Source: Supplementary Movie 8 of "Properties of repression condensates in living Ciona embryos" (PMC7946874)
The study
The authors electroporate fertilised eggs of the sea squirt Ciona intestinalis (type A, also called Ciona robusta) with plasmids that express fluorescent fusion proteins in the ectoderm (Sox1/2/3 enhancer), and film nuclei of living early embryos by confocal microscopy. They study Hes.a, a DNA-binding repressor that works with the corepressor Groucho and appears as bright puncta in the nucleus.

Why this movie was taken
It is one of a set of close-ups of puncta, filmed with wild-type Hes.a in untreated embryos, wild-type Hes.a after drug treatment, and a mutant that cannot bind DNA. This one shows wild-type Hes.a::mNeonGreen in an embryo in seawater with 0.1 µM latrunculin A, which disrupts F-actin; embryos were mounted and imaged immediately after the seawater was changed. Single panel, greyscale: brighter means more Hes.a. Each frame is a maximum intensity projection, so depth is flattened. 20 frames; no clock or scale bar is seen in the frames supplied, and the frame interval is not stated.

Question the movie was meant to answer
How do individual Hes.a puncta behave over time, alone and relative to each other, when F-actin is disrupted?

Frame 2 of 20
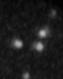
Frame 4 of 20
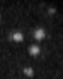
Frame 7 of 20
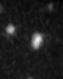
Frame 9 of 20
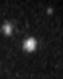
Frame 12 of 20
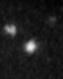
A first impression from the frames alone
Two separate Hes.a pools bridge, merge into one elongated body, shorten within a few frames and stay joined. Seen: the two puncta are well apart at frame 4, adjacent at 5, joined by a dim neck at 6, one elongated body with a continuous bright core by 7, shorter by 9 and a compact oval at 10. They are never resolved again as two separate puncta through frame 20. Established: merging followed by shape relaxation is a standard sign of liquid-like condensates, and latrunculin blocks actin polymerisation. Inference: DNA-bound repressor pools can coalesce once F-actin is reduced, so their separateness may be actively or mechanically maintained and not a property of the protein. The background does not predict this outcome, and only one pair shows it.

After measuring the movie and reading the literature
Two Hes.a droplets join after latrunculin, as published
In one sea squirt nucleus treated with an actin-disrupting drug, two glowing repressor spots meet, become one brighter spot within about three seconds and stay together for the rest of the clip, which is the event the authors made the movie to show.

What could not be tested comes first. There are no z slices, no vehicle or washout movies and no fusion counts, so whether latrunculin caused this merger, and through which actin, is untested. The observation is one pair in one nucleus.

That pair does join. The puncta are 16.6 px apart at frame 4 and 9.2 at frame 6, with the gap filling from 12% to 73% of the dimmer peak. All 14 later frames show one peak. The body goes from elongated (1.44) at frame 7 to nearly round (1.11) at frame 9, about two seconds if frames are 1.1 s apart as Fig. 6b implies. It lengthens again at frame 14 (1.34), though single puncta vary as much.

A projection could make spots at different depths look joined, but then the peak would not rise. Overlaying the real spots that way never exceeds 174; the joined body averages 211, and its signal matches two spots sharing a volume. Full mixing is not proved: two added spots up to 6 px apart also look single in 16 of 16 pairings. True fusion is likely, lasting contact possible.

The control is weaker than it looks. In the untreated close-up the marked pair comes within 5.0 px and then parts; the printed figure stops at the closest approach. Yet two peaks remain visible there, while a shared volume predicts one in 81 of 81 simulations and different depths give two in 44 of 81. Total signal does not decide. These droplets may have passed at different depths, so they do not show that touching wild-type droplets fail to fuse. In another untreated nucleus one close pair stays apart for about 64 s, perhaps never touching.

The reader's wider claim is only partly supported. A DNA-binding mutant fuses without drug in its one movie, so separateness does depend on the protein. The authors told referees they were unsure Ciona nuclei contain F-actin.

The finding is not new. It is the movie's title, the middle row of Fig. 6b, and is discussed with the same actin-restraint idea. Latrunculin-induced coalescence of nuclear bodies was known in frog oocytes.

One unreported lead remains: puncta in the drug nucleus move about 1.75 times further relative to one another per frame than in the control (1.33-2.35). With one nucleus per condition, and possible embryo or scan motion, it is a lead and not a result.

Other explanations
1. Overlap at different depths. For: the projection flattens depth. Against: peaks <=174 predicted, 192-224 seen in frames 7-20. Likelihood 0.07.
2. Lasting contact without mixing, below resolution. For: one peak predicted up to 6 px, lobe at frame 14, residual axis ratio 1.19. Against: shortening within 2-3 frames. Likelihood 0.2.
3. Untreated wild-type puncta fuse too, drug incidental. For: paper infers occasional fusions from falling puncta number; no counts; Movie 7 may not be a real contact. Against: authors say none were detected without perturbation; a Movie 5 pair 0.86-1.70 um apart stayed two spots for about 64 s, though it may never touch. Likelihood 0.35.
4. Drug acts outside the nucleus (perinuclear actin, cell shape). For: raised by the authors. Against: nothing here. About as likely as nuclear actin.
5. Drug raises encounters, not fusion competence. For: steps between a pair at 18-29 px are 1.75 times larger than for a control pair at similar range (95% bootstrap 1.33-2.35). Against: one nucleus each, steps treated as independent, embryo or z-scan motion possible. Likelihood 0.3.

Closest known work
Nearest: PMC7946874, the source (passages, figures, review file opened): same event, drug and explanation; nothing of the main finding is left as new.
PMC4649616 (passages opened): latrunculin A makes nucleoli and histone locus bodies sediment and coalesce in Xenopus oocyte nuclei. Same drug and outcome; differs in giant, gravity-dominated nuclei and no DNA-binding repressor.
PMC8613291 (passages opened): simulations in which nucleolus-chromatin interactions retard coalescence; same tethering idea, no actin, no Hes.
PMC8068864 (abstract only): MPRIP condensates regain spherical shape when F-actin is disassembled; different protein.
PMC11574006 (abstract only): chromatin deformation makes nuclear condensates coalesce; mechanical, no drug.

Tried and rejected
Depth overlap as the cause: rejected by the overlay test. Saturation, duplicate frames, bleaching: negligible. Re-separation: none as two peaks, but separations up to 6 px would not be seen. My first reading that Movie 7 shows real contact without fusion: withdrawn, because the same overlay test does not support a shared volume at frame 16 (no saturated pixels in that frame's contact). Limits of that control test: tight cutouts from crowded puncta, clipped brightness, fixed offset. A fusion rate in whole untreated nuclei: not claimed, only one close pair tracked. The approaching pair is biased for mobility, so the post-merger pair was used.

